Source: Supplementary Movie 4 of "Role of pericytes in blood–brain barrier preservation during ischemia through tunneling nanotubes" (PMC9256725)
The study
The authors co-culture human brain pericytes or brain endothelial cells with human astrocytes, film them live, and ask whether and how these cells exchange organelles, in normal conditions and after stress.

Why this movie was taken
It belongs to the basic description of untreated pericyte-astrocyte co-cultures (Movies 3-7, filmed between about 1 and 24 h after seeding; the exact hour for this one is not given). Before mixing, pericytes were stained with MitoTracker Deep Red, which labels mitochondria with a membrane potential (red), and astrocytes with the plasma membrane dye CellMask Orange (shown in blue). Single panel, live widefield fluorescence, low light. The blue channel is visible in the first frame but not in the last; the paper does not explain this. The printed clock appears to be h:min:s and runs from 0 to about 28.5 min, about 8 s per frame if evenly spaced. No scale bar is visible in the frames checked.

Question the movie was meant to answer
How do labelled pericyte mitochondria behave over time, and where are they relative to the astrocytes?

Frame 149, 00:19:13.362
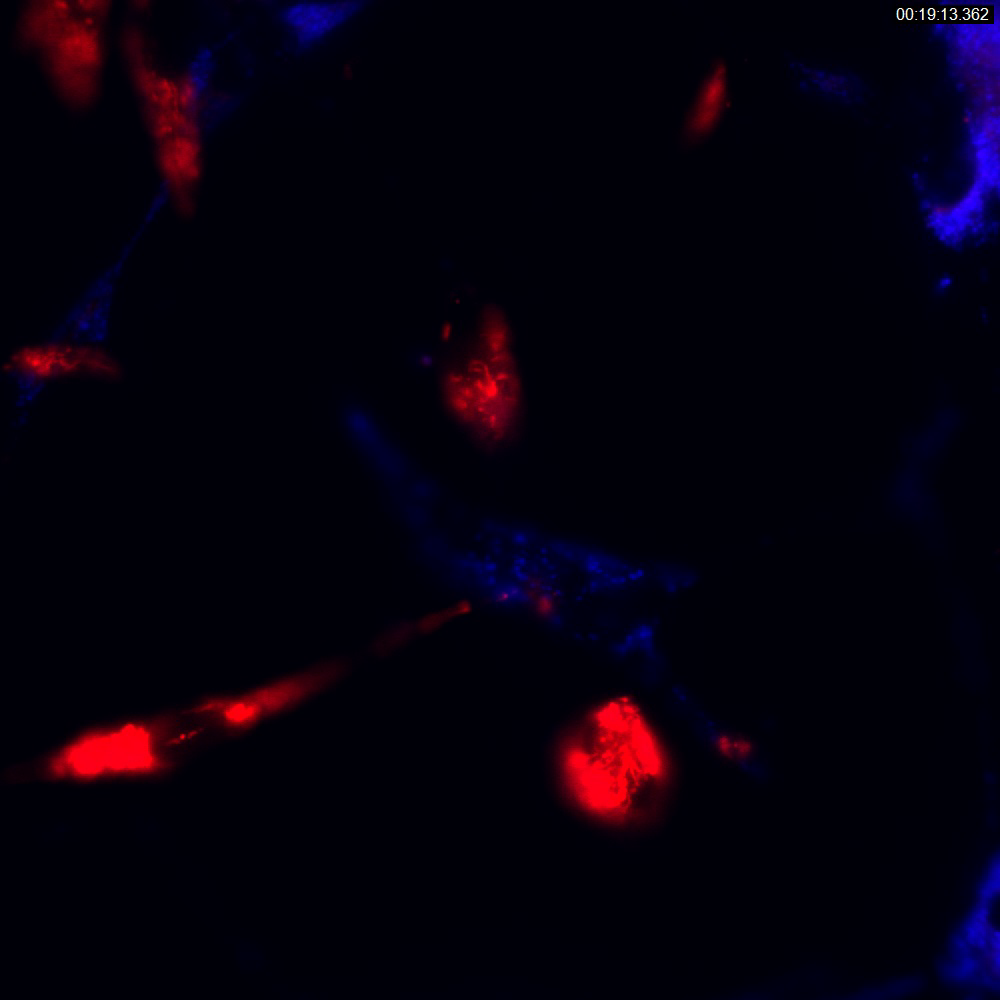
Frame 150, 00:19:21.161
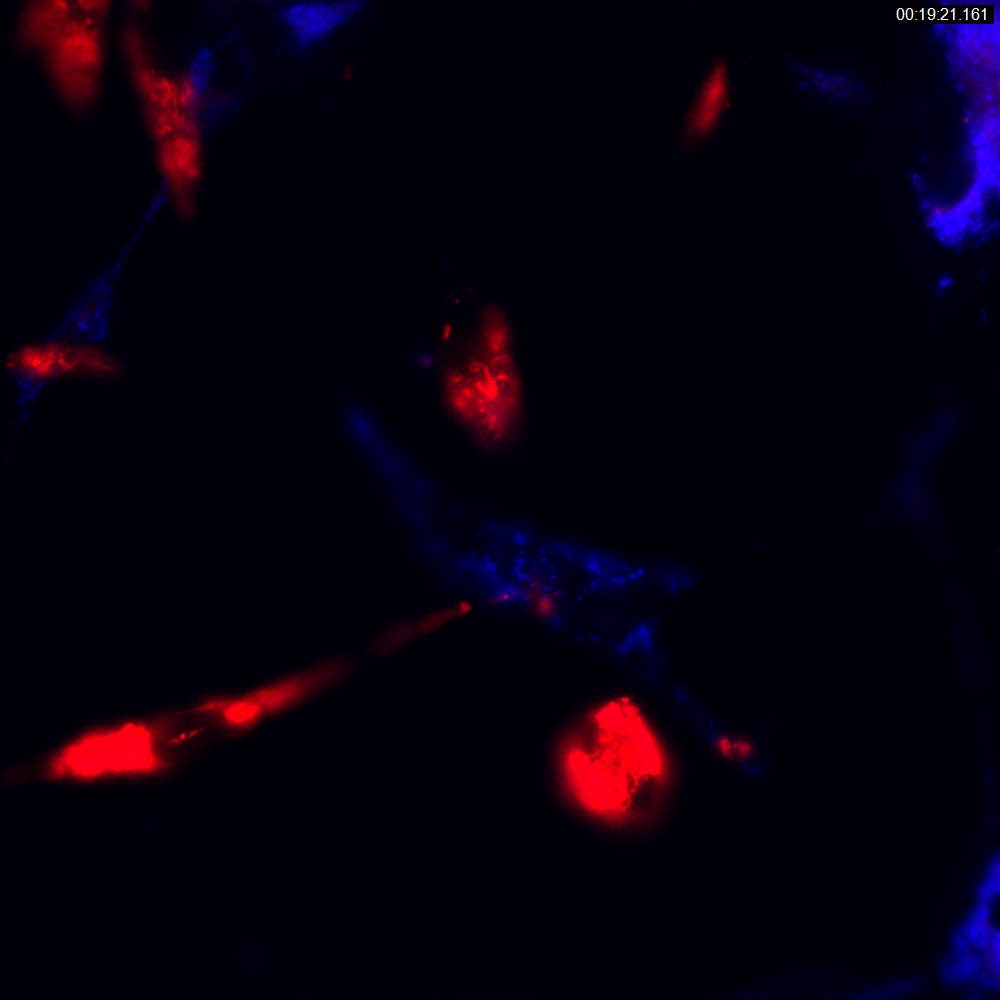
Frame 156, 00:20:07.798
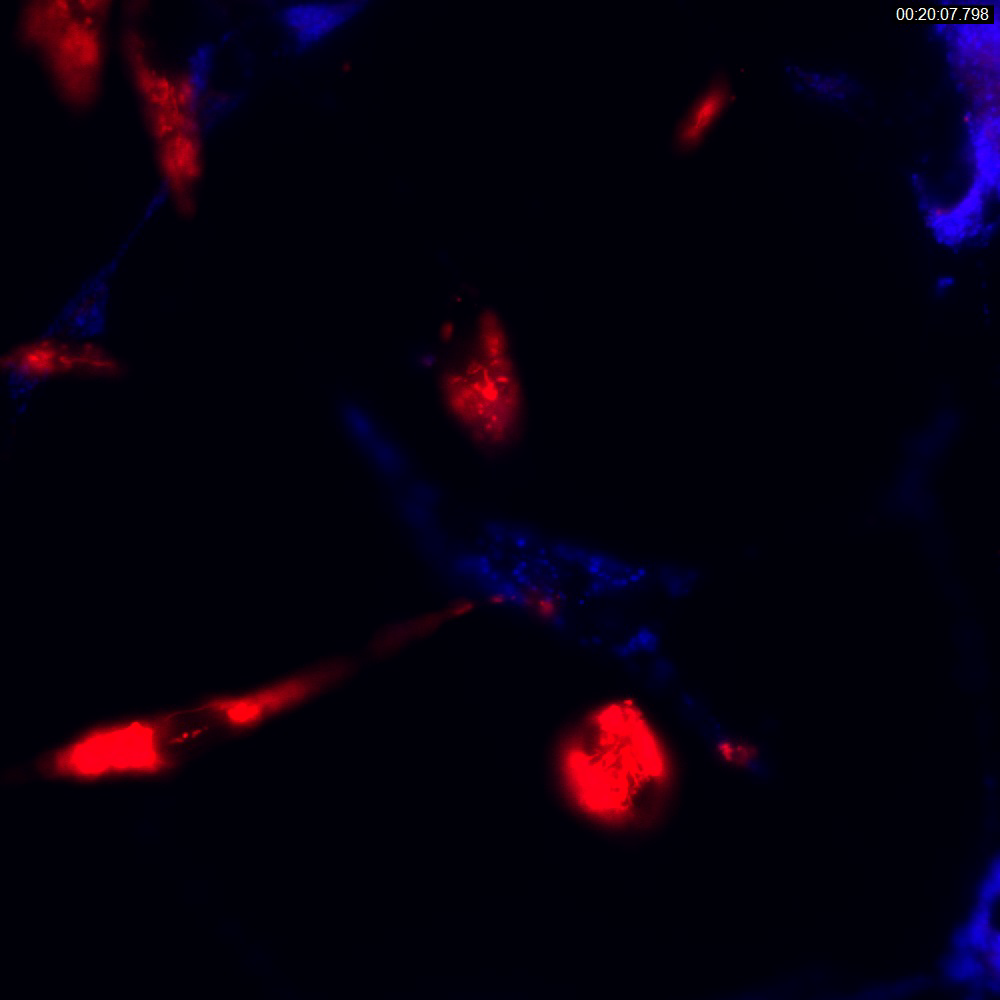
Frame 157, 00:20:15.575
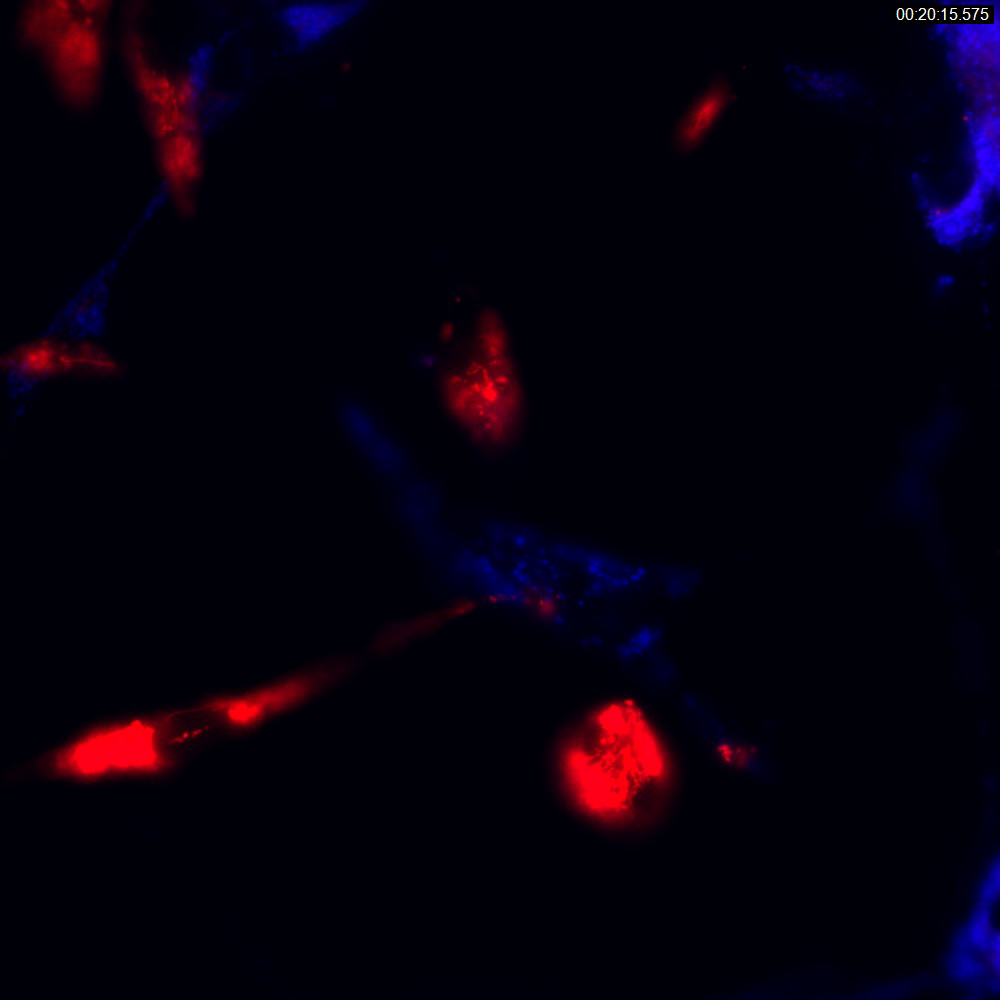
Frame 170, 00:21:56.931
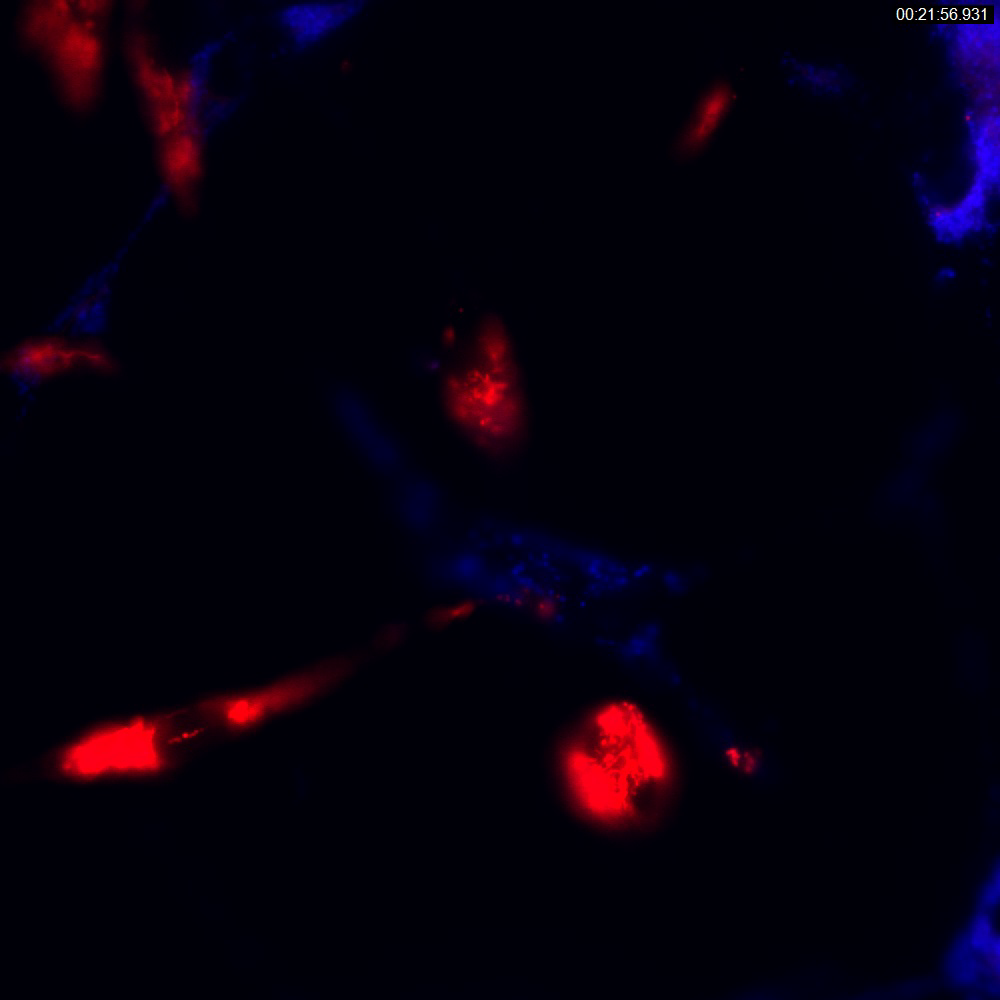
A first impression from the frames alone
A MitoTracker punctum over the astrocyte margin returns to the pericyte's mitochondrial thread. Seen: the punctum nearest the pericyte shifts toward the thread over successive frames, becomes continuous with it at about 20:31 and is part of its tapered end by 21:10 (frame 164). Inference: a pericyte mitochondrion that overlapped astrocyte CellMask was still in an unlabelled pericyte extension and was drawn back, by dynein or by retraction of the extension. A true return from the astrocyte is the more radical alternative. Either reading matters, because a single snapshot would have scored this punctum as transferred. The background asks only where pericyte mitochondria go, so backward traffic at the contact is unexpected.

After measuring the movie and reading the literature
Mitochondrion at astrocyte edge slides back toward pericyte
In one film shown as evidence that pericytes hand mitochondria to astrocytes, one of about five labelled spots over the astrocyte's edge travels back to the tip of the pericyte's mitochondrial thread, so a spot over an astrocyte in a single image need not have been transferred.

First, what could not be tested. The movie has no pericyte membrane label, transmitted light or z-stack, and no motor was blocked. It can show that a spot moved, not which cell held it or what moved it.

A pericyte sends a thin row of mitochondria to the lower edge of an astrocyte, with about five separate red spots beyond the thread. One of these five goes back to the thread. Seen: it stays almost still for about nine minutes, then from frame 152 slides toward the pericyte, 18 px in all, 12 of 14 steps in that direction, as one continuous kymograph line. Reference structures move at most about 2 px, the other way in x, and blue beneath the spot falls by more than half. This is not fading in place. Of the other four, one also moves back without reaching the thread and three stay still.

The joining is less secure. Signal passes in order from the outer box to the gap to the thread, and the thread tip meets the spot at frame 159, near the reader's time. But the spot dims, the thread gains about twice the light the spot carried, and focus drifts. Fusion, contact and brief thread lengthening cannot be told apart. Traffic is not one-way either: a faint spot moves forward in frames 140-146, and the thread tip advances around frames 95-105.

Inferred: the mitochondrion was probably still in an unlabelled pericyte extension and moved back along it. Whether a motor or a retracting extension did this is undecided. Movie 6 gives partial support: its mitochondria withdraw while a process remains visible, though that donor cell is also retracting. Red withdraws in 3 of 5 other movies, only one of them measured; one is mixed and one not testable. Return of a single spot was not resolved in any of them. Real transfer elsewhere is not disproved.

The source paper uses this footage, rotated, as Fig. 1A4 and describes transport from pericyte to astrocyte. No backward movement was found in the passages or supplement text read. Its counts come from confocal planes, so they are not directly undermined.

Two-way, stop-and-go mitochondrial movement in nanotubes is already published (PMC11011538). What is left as new is one measured example, in published transfer footage, of a spot that a widefield snapshot could have called delivered. Return from inside the astrocyte has no positive evidence.

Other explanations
1. Fading in place with thread lengthening, or focus change: rejected for frames 152-158, where the peak moves 11-13 px while still bright (73-123). Possible for frames 159-163; about 15-20% that the apparent joining is only this.
2. Stage drift or astrocyte movement: references move 0-2 px in the opposite x direction; under 3% for the main leg, but a real part of the later shift.
3. CellMask bleed-through: blue at the spot is close to its surroundings and does not track its red; under 3%.
4. Red dye in an astrocyte organelle moving along the margin: not excluded without a genetic marker; about 10%. The source's dye-leak control speaks against much free dye, but only its legend was read.
5. True return from astrocyte cytoplasm through an open bridge: no positive evidence, not excluded; about 5%.
6. Retraction of the pericyte extension: a variant of the main explanation. The still spot at x 514 and the cell body's advance (+6 px by frame 165) are against it; the x 530-to-517 shift is for it. Undecided.

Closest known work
Nearest opened: PMC11011538 (passages read). Same: mitochondria in nanotubes move in one or both directions, saltatory with pauses (mean 28 nm/s; kinesin and myosin VI implicated). Differs: B-lymphoma cells; no single mitochondrion returning from apparent acceptor overlap was found in the passages read. Left as new: one measured return in pericyte-astrocyte footage published as forward transfer.
PMC9256725 (source, opened): same footage as Fig. 1A4, reported as forward transfer; return not reported.
PMC10598779 (opened by keyword, only a reference-list hit): glioblastoma nanotubes; nothing on backward movement found that way.
PMC13578765, PMC10195781 (abstracts only): bidirectional transfer between two cell types, not return of one organelle.
PMC13030966, PMC10917768 (abstracts only): MitoTracker signal without mitochondria in acceptors; a different caveat.
PMC5793800 (abstract only): Miro/TRAK2-dependent retrograde transport; generic mechanism.

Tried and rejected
Phase correlation of the whole central astrocyte as a fine reference: noisy because vesicles move; other local references used too. The second spot group as an independent clean return: downgraded, shift partly shared. A general claim that neighbours stayed still: withdrawn, since one of them (x 530 to 517) also moved back. A one-way backward rule: rejected, since forward movement is seen in frames 95-105 and 140-146. Origin of the spot: haze that sharpens at frames 72-80, so its departure from the pericyte is not shown. Movie 3 kymograph: too noisy for a speed. Micrometre speeds: not given, no scale bar in this movie.

